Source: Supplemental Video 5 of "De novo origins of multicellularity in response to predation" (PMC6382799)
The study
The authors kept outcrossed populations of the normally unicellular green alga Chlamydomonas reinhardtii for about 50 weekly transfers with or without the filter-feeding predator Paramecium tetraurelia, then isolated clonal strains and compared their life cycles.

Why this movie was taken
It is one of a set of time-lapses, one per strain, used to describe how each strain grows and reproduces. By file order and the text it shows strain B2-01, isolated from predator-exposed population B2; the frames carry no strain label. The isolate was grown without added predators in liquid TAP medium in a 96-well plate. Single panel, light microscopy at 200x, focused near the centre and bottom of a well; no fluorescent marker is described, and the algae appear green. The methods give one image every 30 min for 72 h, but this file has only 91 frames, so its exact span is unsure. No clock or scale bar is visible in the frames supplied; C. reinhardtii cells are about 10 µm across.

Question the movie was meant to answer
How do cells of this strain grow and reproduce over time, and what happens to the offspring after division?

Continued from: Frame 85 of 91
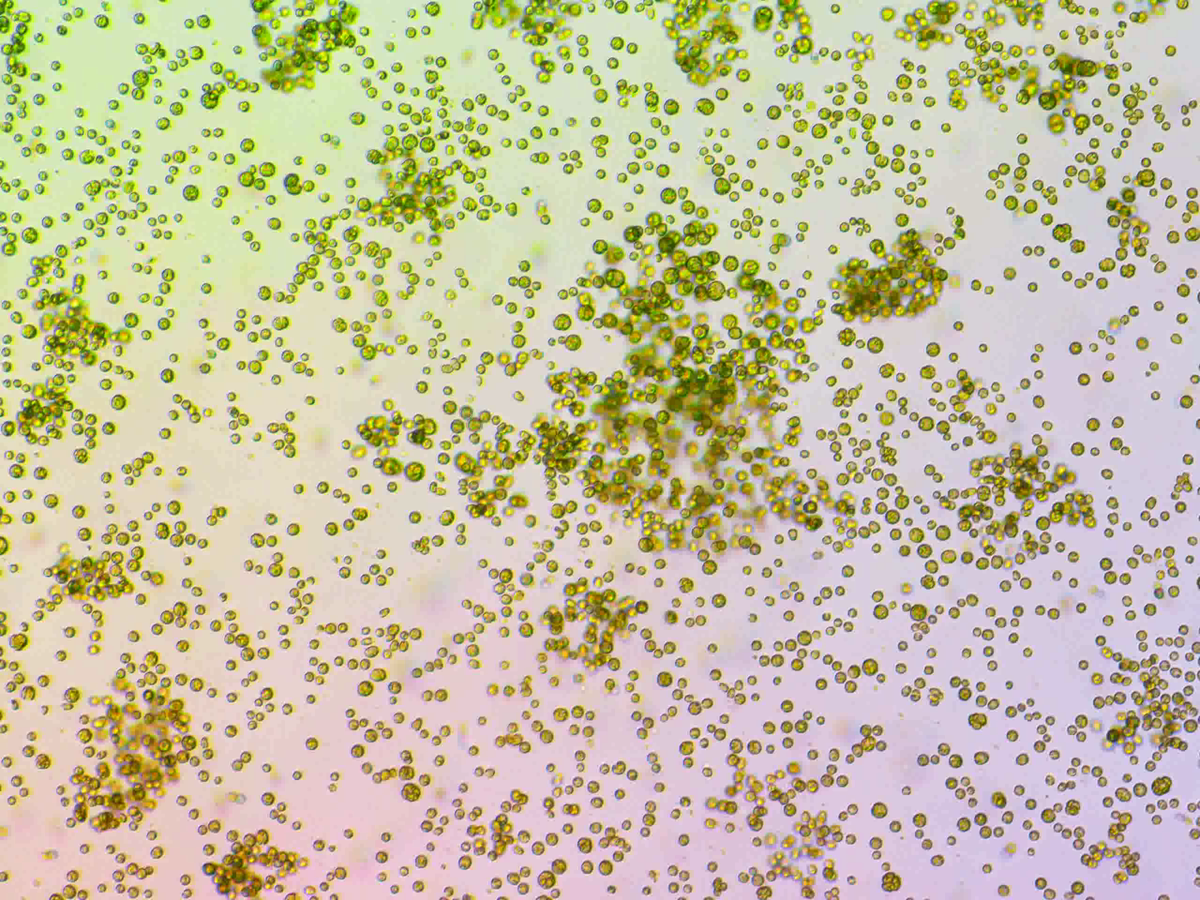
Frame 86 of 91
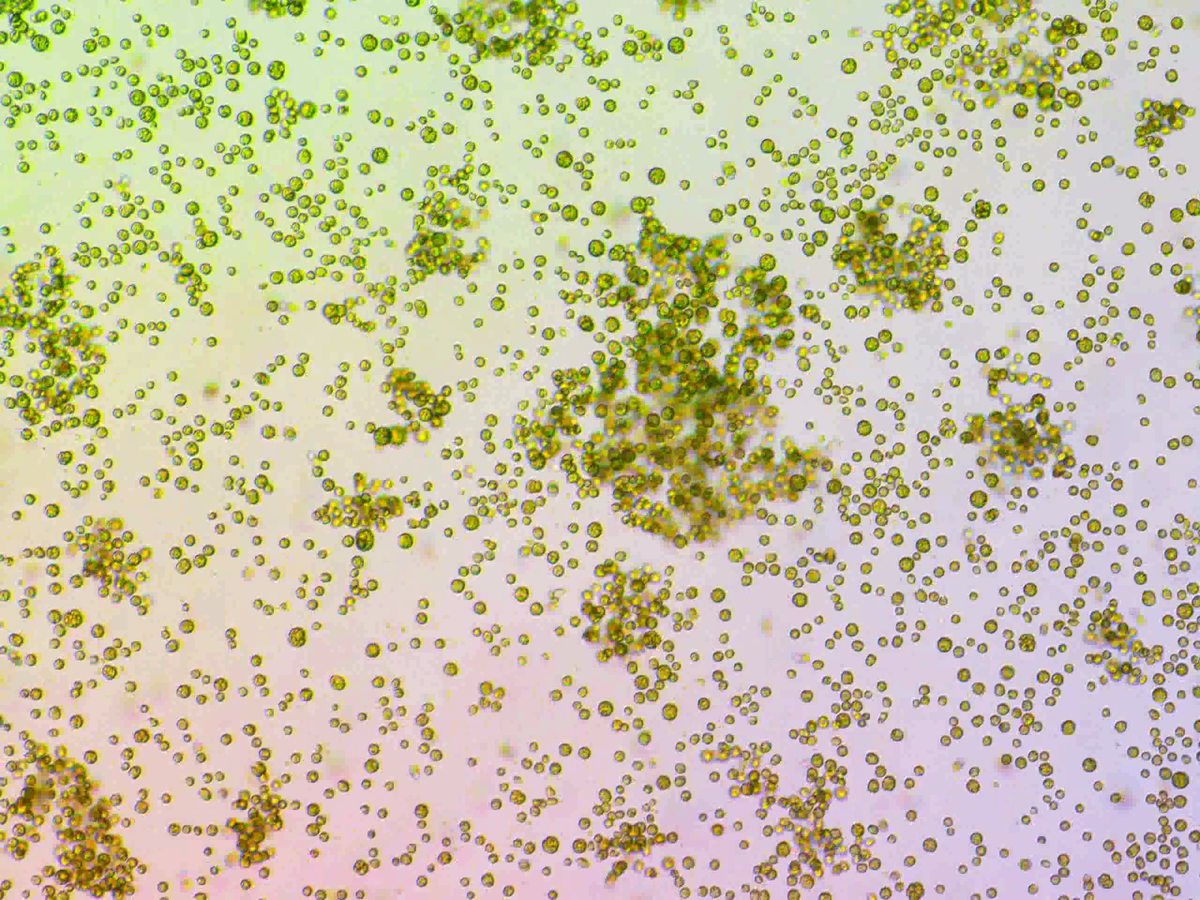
Colonies mostly hold together over this interval while changing shape, so cohesion within groups outlasts their loose hold on the well floor. The compact group that arrived beside the central colony's upper right stays there and still has dozens of cells, but it opens into a rounder, looser mass. Its persistence makes a brief chance pass less likely, though it does not show attachment to the floor.

The central colony becomes more crowded, and its right-hand arm is dense again, so the loosening in the last frame was not lasting release. Many of its cells overlap out of focus, which suggests a pile several layers deep; repacking could therefore change its apparent density without new cells. The right-hand group gathers into a dense ball with a short chain above it, probably also by rearrangement.

Other groups shift in differing directions, consistent with weak anchorage or local flow. Free cells, including mulberry-like division clusters, remain abundant without a clear rise, so no new hatching wave is evident.

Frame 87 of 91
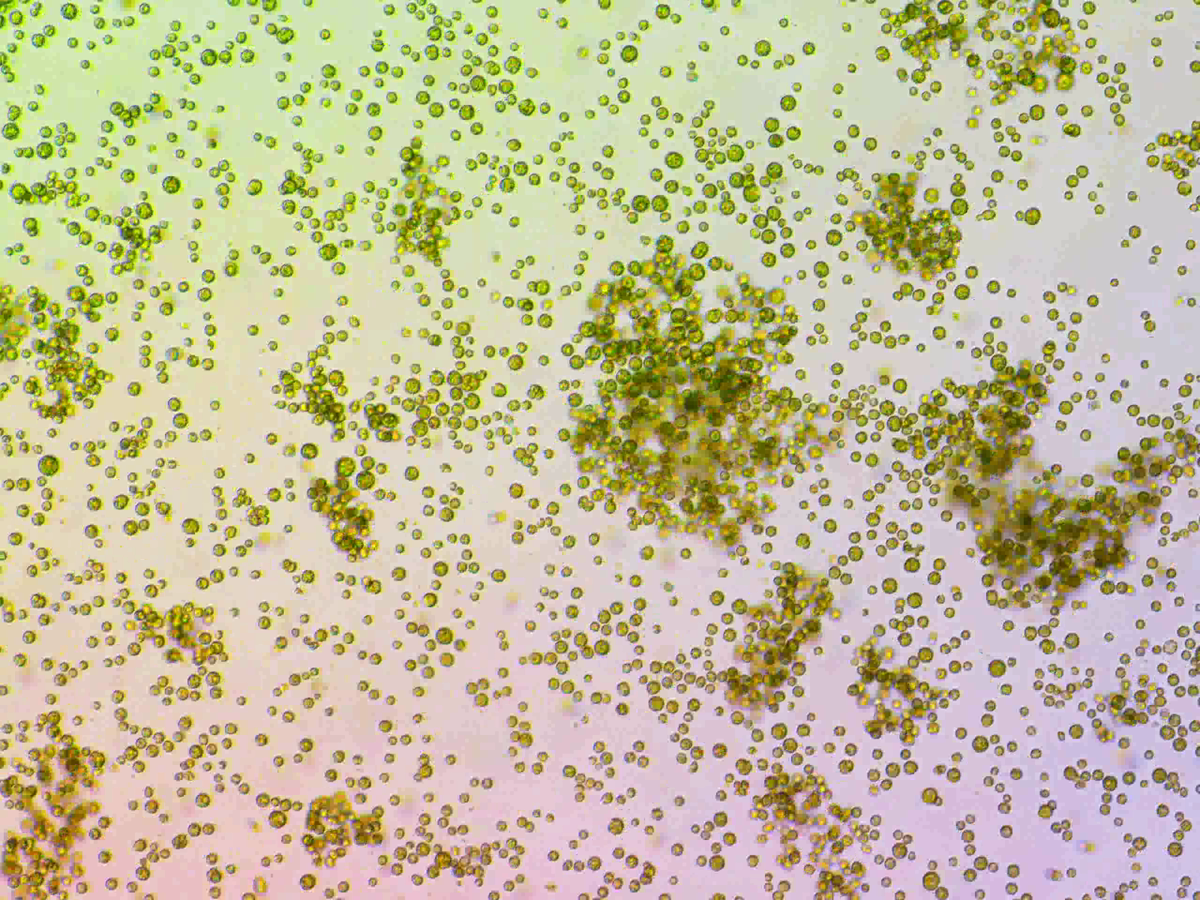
Large multicellular masses are themselves mobile in this culture, so a colony's size at one site now reflects transport as well as division. Where the right-hand group held a few dozen cells, there is now a two-lobed arc of well over a hundred, reaching the field's edge. Fission could not supply so many cells in one interval, so a raft has probably drifted in or settled from above and either joined or displaced that group. Its blurred, overlapping cells suggest several layers, and its extended shape suggests adherent clusters linked end to end rather than one clone's tight ball.

The central colony keeps its site but becomes rounder as its internal gaps close and its left-hand bulge is lost or drawn in. The group below it is gone, and a similar one lies further right, probably displaced whole. The compact group at its upper right persists and tightens again. Free cells show no clear change in number, so no hatching wave is evident.

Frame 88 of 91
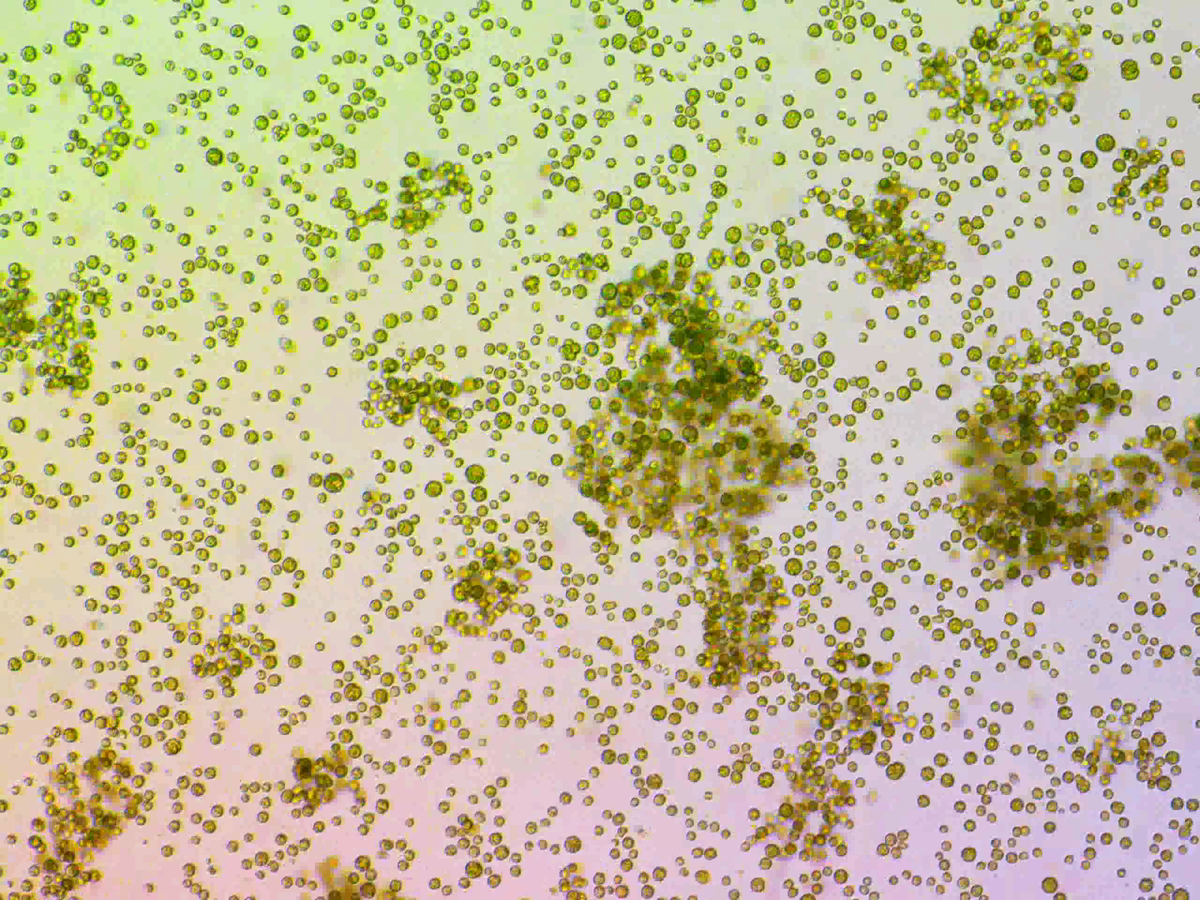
The large raft on the right has stayed and folded up, so it behaves as a flexible, cohesive mass rather than a passing drift. Its two-lobed arc has drawn into a compact C of overlapping cells, still linked to a chain at the field's edge. Cells probably adhere through residual walls or sticky matrix that lets clusters pivot against one another, although local flow could have packed them.

The central colony keeps its site but gains a tail of dozens of cells from its lower edge. The group that lay just below and to the right is no longer there, so it probably shifted and lodged; extension of the colony itself is also possible. Either way, fission is too slow to make this tail in one interval.

The compact group at the colony's upper right again persists, elongated, while smaller groups to the left seem displaced by unequal distances, which fits weak anchorage. Free cells remain abundant, without a clear hatching wave.

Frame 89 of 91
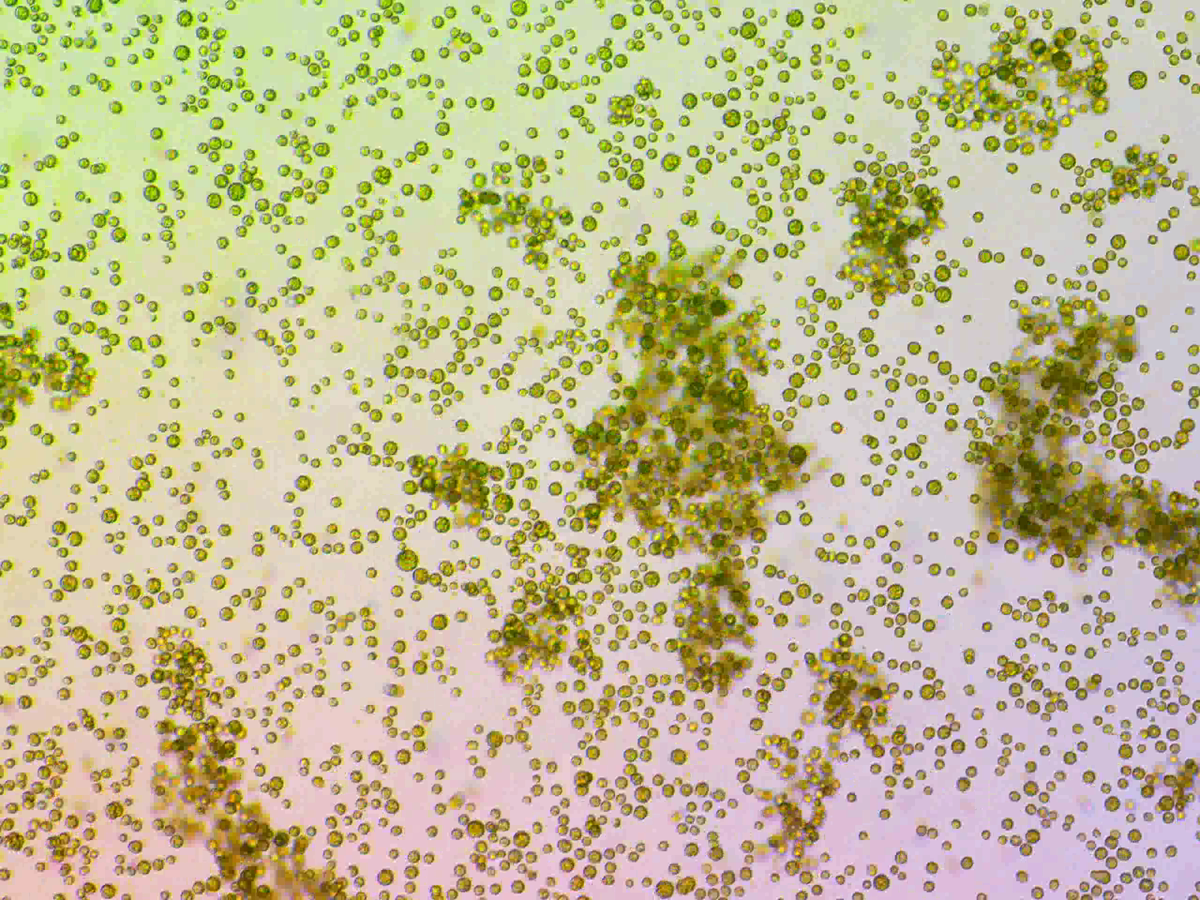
Groups on the left side of the field are being carried while their members stay together, so cohesion between cells exceeds their hold on the well floor. Three clusters left of the central colony reappear further right and lower, and a long band now lies where the lower-left colony and its neighbours were separate. The band probably formed as these groups, or others from beyond the field's edge, drifted together and lodged end to end. Groups to the right of the central colony hardly move. This regional pattern favours local fluid flow more strongly than I allowed before, and also argues against stage movement.

The large right-hand raft opens from a C into an L, with a thicker arm reaching the field's edge. It remains continuous while bending, as expected of clusters joined by flexible contacts. The central colony keeps its site and its new tail, which supports lodging rather than brief overlap. Free cells show no clear net increase, so rearrangement rather than hatching dominates.

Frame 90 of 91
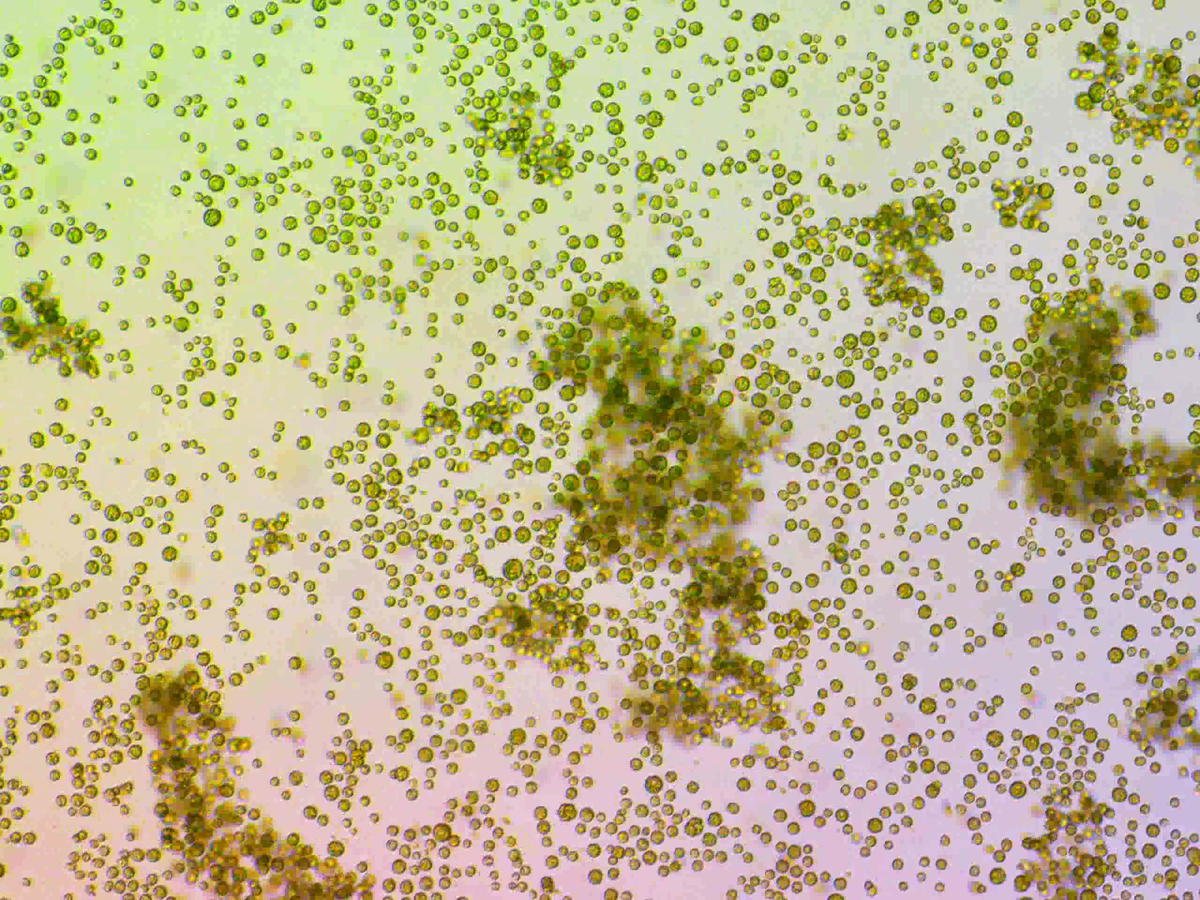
Transport now reshapes the right side of the culture and reaches the central colony itself, while the larger masses still hold their cells together. The colony's upper part is displaced by four or five cell diameters, away from the raft and toward its own tail, while its lower part hardly moves. The colony therefore bends and packs down rather than sliding as a rigid piece, and no longer keeps a fixed site.

The two groups below and right of it have left their places, and the tail now ends in a broad foot of clusters. They may have lodged there, although one could instead be the group now nearer the lower-right corner. The tail itself has stayed joined, which again favours adhesion over chance overlap.

The ring-like group at upper right lies closer to the field's edge, or has been replaced by another. The calmer right side I described last time was therefore temporary, and any local flow must vary over time.

The right-hand raft keeps its bend but packs more tightly, and the lower-left band persists. Left of the central colony, a compact group is gone and only loose small clusters lie nearby, so smaller groups remain less stable. Free cells have become denser between the colony and the raft, many of them already large, so they probably arrived rather than hatched there.

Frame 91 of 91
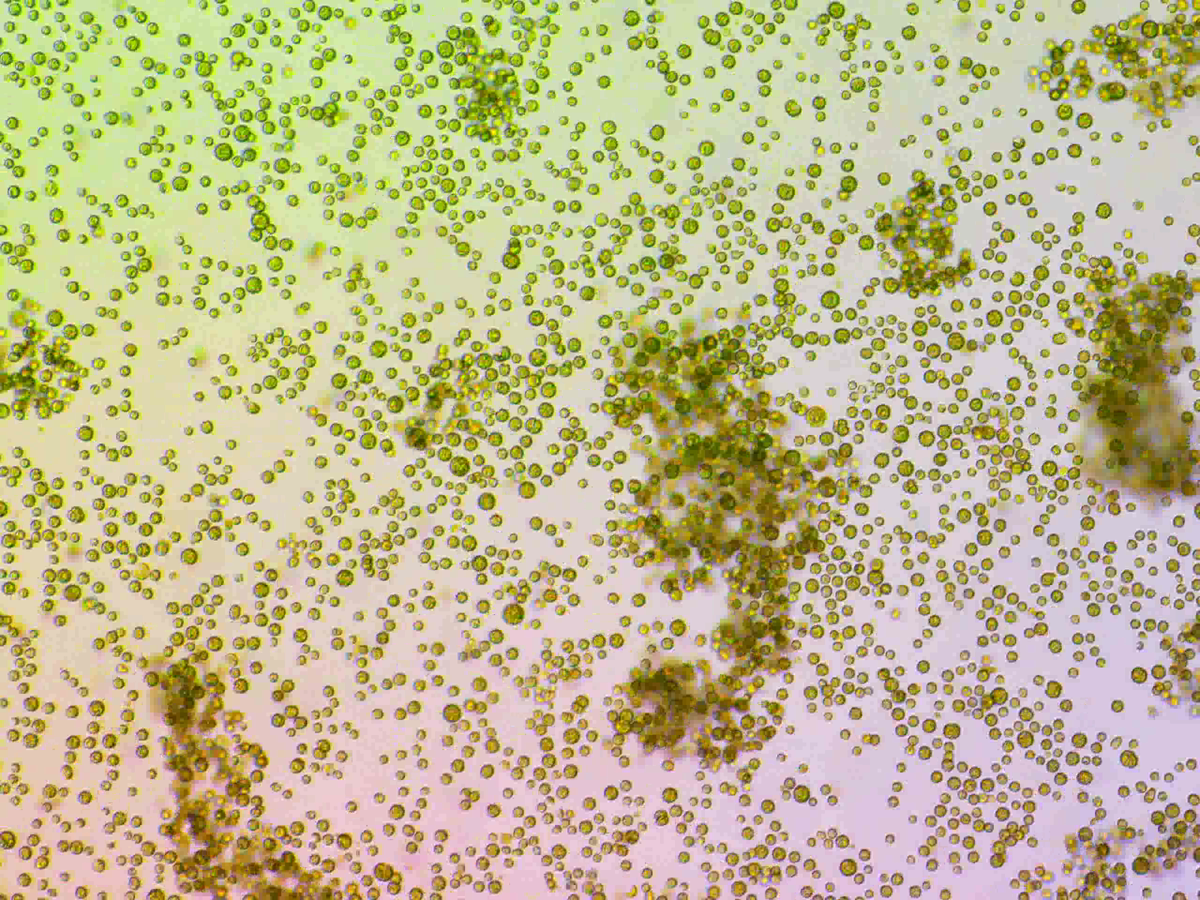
Transport again moves the central colony, this time back toward the right-hand raft. The main body shifts by about five cell diameters with upper and lower parts moving together, reversing the sideways displacement of the last interval, while the tail lags and the foot stays nearly in place, still attached. The mass therefore pivots on flexible contacts. It also loosens into more distinct cells, while the foot gains a dense ball of cells, probably including the group that lay to its left. The raft shifts toward the field's edge in the same direction, but groups along the top move the opposite way. Such shear suggests circulating flow in the well rather than stage movement, with cell contacts strong enough to survive it.

Free cells crowd further between colony and raft. Their mixed sizes point to arrival more than hatching.

The movie ends with unicells and multicellular groups side by side. Early, traceable clusters show that this strain divides by multiple fission and often retains daughters, though many escape. The late masses probably combine retention with aggregation, so their size cannot show clonality.

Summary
This *Chlamydomonas* strain grows by multiple fission: a cell enlarges through a long G1, then cleaves quickly into several daughters, which may disperse or stay beside their siblings. If frames are 30 min apart, which is unsure, the movie covers about 45 h. About twenty cells or pairs settled at frame 1 had produced clusters of three to eight by frame 12 (about 5.5 h). The remaining large founders divided by frame 26 (12.5 h).

By frame 34 (16.5 h), two isolated founders had become loose groups of about six to eight cells. Their members enlarged and divided again by frame 47 (23 h), so retained daughters re-enter the cycle. Other groups dispersed. Free cells multiplied overall, but their number on the well floor also swung up and down (about 820, 370 and 730 at frames 56, 58 and 59). From frame 83, groups shifted, bent and joined faster than fission allows. Transport and adhesion then shaped the masses alongside growth, and many free cells remained at the end.

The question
The movie answers this partly. Reproduction is clear: cells enlarge, divide by multiple fission and repeat this within groups (frames 12–14, 26 and 47). Offspring have mixed fates. Many stay at the mother's site through another G1 and division, best shown by the two isolated founders above centre (frames 1, 26, 34 and 47). Others leave, sometimes after a delay, as in the left-of-centre group by frame 47, and some tight clusters move off whole (frames 55–59).

The central colony is weaker evidence, because a single cell and two pairs already lay together there at frame 1. After frame 83, group size cannot distinguish retention from aggregation. Two other movies of this set (Videos 1 and 4) end almost entirely as separate cells, one of them crowded, so crowding alone does not build such masses. What holds daughters, and whether they have flagella, is not visible.

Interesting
Daughters in several groups sit with clear gaps yet stay together and grow (frames 26–34). Opening of the mother wall may therefore be separable from dispersal, with matrix, wall remnants or poor motility holding cells in place. I am fairly sure of the arrangement, but not the cause. In other predator-evolved isolates, clustered cells keep active flagella but the groups show no directed movement (PMC5790280), so loss of flagella need not be the reason. Wall and matrix stains, flagellar imaging and added lytic enzyme would test it.

The typical free cell becomes about 15–20% smaller around frames 26–30, 50–56 and 78, then grows again. This suggests loosely synchronised hatching every twenty to twenty-six frames, set by light or shared history. Confidence is moderate: cells also exchange with the medium above, and a lighting change at frame 73 overlaps the last dip. Whole-well counts, DNA content and altered lighting would test it.

Late groups joined and stayed joined while bending and shifting (frames 83–91). Sticky contacts could build chimeric colonies and let fragments found others. *C. reinhardtii* is known to form both wall-bound palmelloids of 4–16 cells and larger matrix-held aggregates (PMC6912462), so both routes are plausible. Joining is clear, but adhesion is only probable and mixed ancestry is a guess. Mixing two differently tagged lines of this strain, then applying gentle flow, would test both.

